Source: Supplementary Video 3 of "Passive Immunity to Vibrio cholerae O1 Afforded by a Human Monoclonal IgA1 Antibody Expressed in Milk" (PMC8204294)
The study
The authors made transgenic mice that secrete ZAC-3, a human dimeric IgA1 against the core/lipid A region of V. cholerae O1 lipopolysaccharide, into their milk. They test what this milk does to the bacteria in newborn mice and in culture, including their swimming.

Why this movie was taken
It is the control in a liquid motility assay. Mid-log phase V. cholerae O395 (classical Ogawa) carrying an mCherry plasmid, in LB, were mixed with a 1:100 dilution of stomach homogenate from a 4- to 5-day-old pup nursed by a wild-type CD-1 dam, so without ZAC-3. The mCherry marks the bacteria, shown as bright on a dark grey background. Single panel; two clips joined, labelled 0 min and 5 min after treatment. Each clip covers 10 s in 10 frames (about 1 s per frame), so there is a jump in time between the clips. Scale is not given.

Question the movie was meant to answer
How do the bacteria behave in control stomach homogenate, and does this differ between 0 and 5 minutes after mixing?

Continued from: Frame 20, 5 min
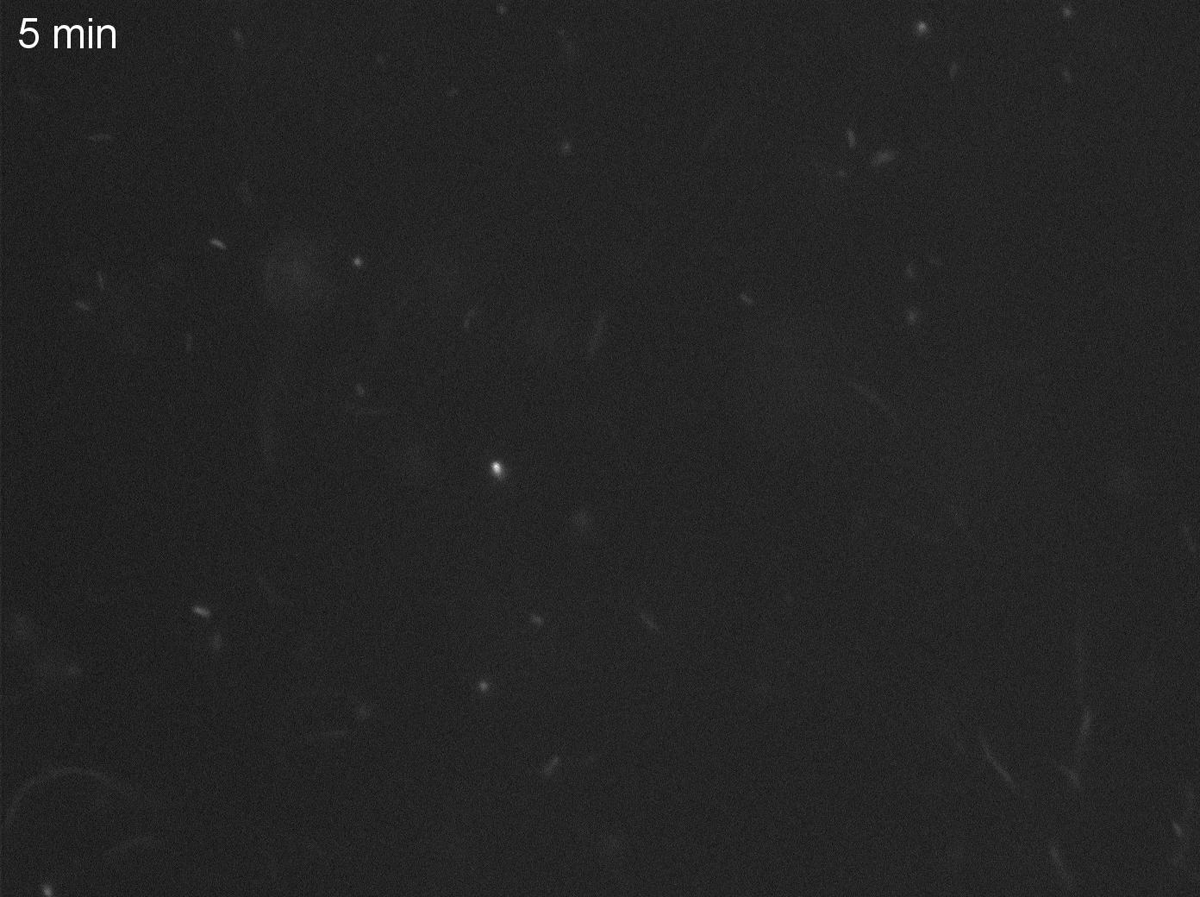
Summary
*Vibrio cholerae* swims with a single polar, sheathed flagellum driven by sodium influx. Antibody against LPS could stall or cross-link the cells, and this control omits that antibody.

In the 0 min clip, swimmers smear their mCherry signal into new curved paths in each exposure, some making U-turns or near-circles, which suggests swimming near the glass. Other cells drift together slowly, probably carried by flow, and some sharpen and stop as they reach the focal plane. Held cells either stay fixed or pivot, and several contacts last only a second or so.

In the 5 min clip, swimming continues, including a broad semicircle near its end. Several rods occupy nearly the same places as before, so they probably stayed attached across the gap; one of these places was taken by a cell that settled only in the last seconds of the 0 min clip. More short rods are in focus, probably through settling or adhesion. The brightest cell turned to a spot, then began tipping out again. Arrivals, departures and pivoting continued. No large aggregates appeared in focus, though one drifting, out-of-focus body could be a small clump.

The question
The movie answers this partly. In control homogenate the bacteria keep swimming and stay mostly single at both times. Two differences stand out at 5 min. Cells held in focus through most of a clip rise from about 17 to about 30. Short paths also become more common: the clearest long ones measured span roughly five to eight body lengths, against eight to fifteen at 0 min. Traces of single cells join end to end in both clips, so each exposure lasts nearly the whole second between frames and these lengths compare like with like. Swimmers may therefore be slower or more confined near the glass at 5 min, but the fastest, faintest paths are harder to see in that darker clip, only a few paths were measured, and one field cannot establish a trend. This movie alone shows no effect of ZAC-3. In the paper's companion movie with ZAC-3 stomach contents, multicellular clumps are present from the first frame and paths longer than about three body lengths are missing at 5 min, unlike here.

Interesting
1. Held cells differ in their freedom: some keep their angle while neighbours swing or tip. This could reflect body contact versus a polar tether. I am confident of the pivoting, not of its cause. Faster imaging of flagellum, pilus and motor mutants would separate tethers and distinguish motor-driven from thermal motion.

2. Swimming speed varies widely, from one or two body lengths per second in one 5 min cell to about eight in another, and about fifteen in the fastest clear 0 min path. This could mean differing motor output, surface drag or depth. I am fairly sure of the spread. Three-dimensional tracking with a sodium-motor inhibitor and a plain LB control would test it.

3. Surface cells increase over five minutes while some contacts stay brief. This could mean a slow shift from reversible to lasting attachment, perhaps aided by milk components, or simply settling or a small focus change. I am least sure here. Continuous imaging with and without homogenate, alongside non-motile cells, would measure arrival and residence times.

